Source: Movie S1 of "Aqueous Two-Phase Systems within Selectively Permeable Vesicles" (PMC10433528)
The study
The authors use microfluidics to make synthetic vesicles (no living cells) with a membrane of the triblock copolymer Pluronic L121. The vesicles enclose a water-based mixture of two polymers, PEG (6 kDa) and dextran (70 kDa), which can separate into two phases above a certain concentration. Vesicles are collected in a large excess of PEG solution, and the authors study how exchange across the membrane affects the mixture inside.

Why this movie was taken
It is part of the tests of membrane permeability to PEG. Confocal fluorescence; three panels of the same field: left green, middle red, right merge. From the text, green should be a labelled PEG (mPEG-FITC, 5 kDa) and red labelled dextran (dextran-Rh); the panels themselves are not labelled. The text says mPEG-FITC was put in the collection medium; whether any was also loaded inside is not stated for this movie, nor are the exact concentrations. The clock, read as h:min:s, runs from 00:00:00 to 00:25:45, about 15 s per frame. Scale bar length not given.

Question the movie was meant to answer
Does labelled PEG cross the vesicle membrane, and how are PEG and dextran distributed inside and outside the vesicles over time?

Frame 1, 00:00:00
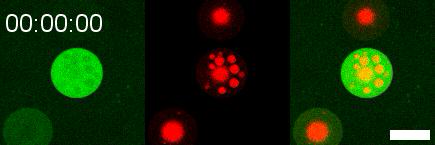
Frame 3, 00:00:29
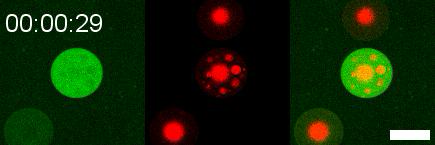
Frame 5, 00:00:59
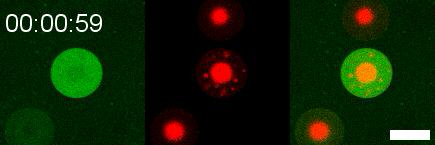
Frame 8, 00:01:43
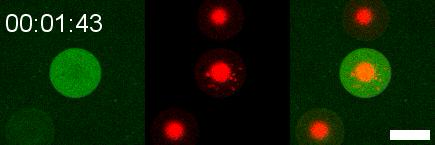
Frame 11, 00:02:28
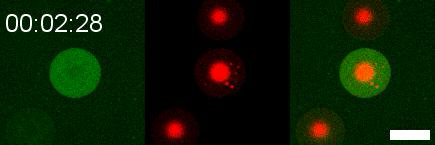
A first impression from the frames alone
Labelled PEG passes through equality with the medium and settles below it, although it began above it. Frames: all three vesicles start brighter than the medium in labelled PEG (about 1.2, 2 and 6 times by my notes), cross its level in order of starting brightness, and end at about 0.65 to 0.76 of it, including outside the dextran core. Established: a permeant polymer equalises its chemical potential, not its concentration, so trapped dextran that disfavours PEG can hold PEG below the outside level. Inference: the vesicle may behave as a Donnan-like, non-ionic partition cell whose final PEG level is set by retained dextran. Bleaching faster than resupply, or less label in the light path through the vesicle, would look similar.

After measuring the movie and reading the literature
Trapped dextran probably keeps labelled PEG low inside vesicles
Three synthetic vesicles that start brighter than their surroundings in labelled PEG become dimmer than them within about 3 to 12 minutes, probably because dextran trapped inside leaves less room for PEG; the source paper already builds this into its equations and draws the low end state.

First, what could not be tested: there is no second movie, no dark-incubated sample and no dextran-free vesicle with labelled PEG. The fall below the medium is seen; its cause is inferred.

The vesicles hold PEG and dextran behind a membrane that passes PEG but not dextran. In 3 of 3 vesicles of this one field, two of them well measured, labelled PEG in the dextran-poor shell starts above the nearby medium and ends below it: 6.15 to 0.76, 1.99 to 0.63 and 1.26 to about 0.7. They cross at 12.4, 4.2 and 3.0 min. Every frame from shortly after crossing stays below 1, and random patches of empty medium give only 0.95-1.05. The bottom vesicle has levelled with a flat shell. The middle one is still falling, and its shell slopes towards the dark core, so blur contributes there.

Equal chemical potential does not mean equal concentration. The shell keeps several percent dextran (Fig. S3), which repels PEG. The paper's equation, with its coefficients and dextran levels, gives ratios of 0.61-0.85 for media of 9-12% PEG, bracketing the movie's 0.64-0.78. That is consistency, not proof: the movie's medium is unstated and the plotted PEG values come from the same equation.

Bleaching is the main rival. Similar loss rates in all three vesicles fit it, and the halo of leaving label was weaker than still fluid predicts. But by eye Fig. 2a, taken 2 days after production, shows dim vesicles in all three media, so bleaching need not explain the deficit; it may speed the decline. Unequal end levels speak against one shared equilibrium composition, and are left unexplained; focus is plausible.

The bright start is probably enclosed label leaving vesicles of different age, as the brightest one still has uncoalesced dextran droplets. A shared time-shifted curve did not fit, and how the label was loaded is not stated, so this stays a guess.

The central idea is in the source paper: eq. 1, the Fig. 2a images, the Fig. 4b phase diagram, and Fig. S8, which draws a permeable vesicle with a paler PEG shell than its medium and names PEG outflow. A general theory for neutral solutes is also in print (PMC10687073). What the paper does not say is that its movie, cited for label that 'penetrates', shows net loss, in minutes. That is a correction to how the movie is read, not a new phenomenon. Single exposures after dark incubation, with and without dextran, would test the rest.

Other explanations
1. Bleaching faster than resupply. For: similar early loss rates in 3 of 3 vesicles (0.26-0.36 per min), the weak efflux halo, and the medium dimming 12-14%. Against: Fig. 2a at 2 days, and a medium nearly flat at first, though convection could refresh it. Different starting levels suggest loss before filming only if label loading was equal, which Fig. 1e does not show (it reports dextran). Sole cause of the deficit about 7%; contributor to the decline about 40%. One signal per vesicle cannot separate the two rates. 2. Focus, height or core blur. For: unequal end levels; sloping middle shell. Against: flat bottom shell, unchanging outlines, dim shells in Fig. 2a. Main cause about 10%; contributor to the spread about 50%. 3. Display scaling: one fixed scale cannot reverse shell and medium. About 3%.

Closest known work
Nearest: PMC10433528 (source, opened): same vesicles, same equilibrium and same end deficit; left over is only the label's direction and time course. PMC10687073 (passages opened): general theory of Gibbs-Donnan partition for neutral permeating solutes beside trapped ones; no PEG/dextran vesicle data in the passages read. PMC6465328 (passages opened): PEG/dextran in lipid vesicles whose membrane passes water but not the polymers. PMC9440086 (abstract only): size-selective triblock polymersomes.

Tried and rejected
Efflux halo around the middle vesicle: near/far medium 5.3% early (frames 1-8), 5.6% in frames 9-20, 3.2% late. The excess of about 2% is like an injected 2-count halo, below the 3.8-11 counts estimated for still fluid with assumed diffusion constants, and it peaks after the interior has dimmed: against simple efflux in still fluid, but convection and blur leave it undecided. Single ageing curve: the middle vesicle falls more slowly than the bottom one at the same ratio (0.10 against 0.16 per min at 1.2), so a time-shifted common curve fails; this weakens the different-age reading. Single exponentials fitted worse than double ones for middle and bottom; the double fit failed for top. Red core as bleaching control: near or at saturation, different dye. Fig. 2a was judged by eye.

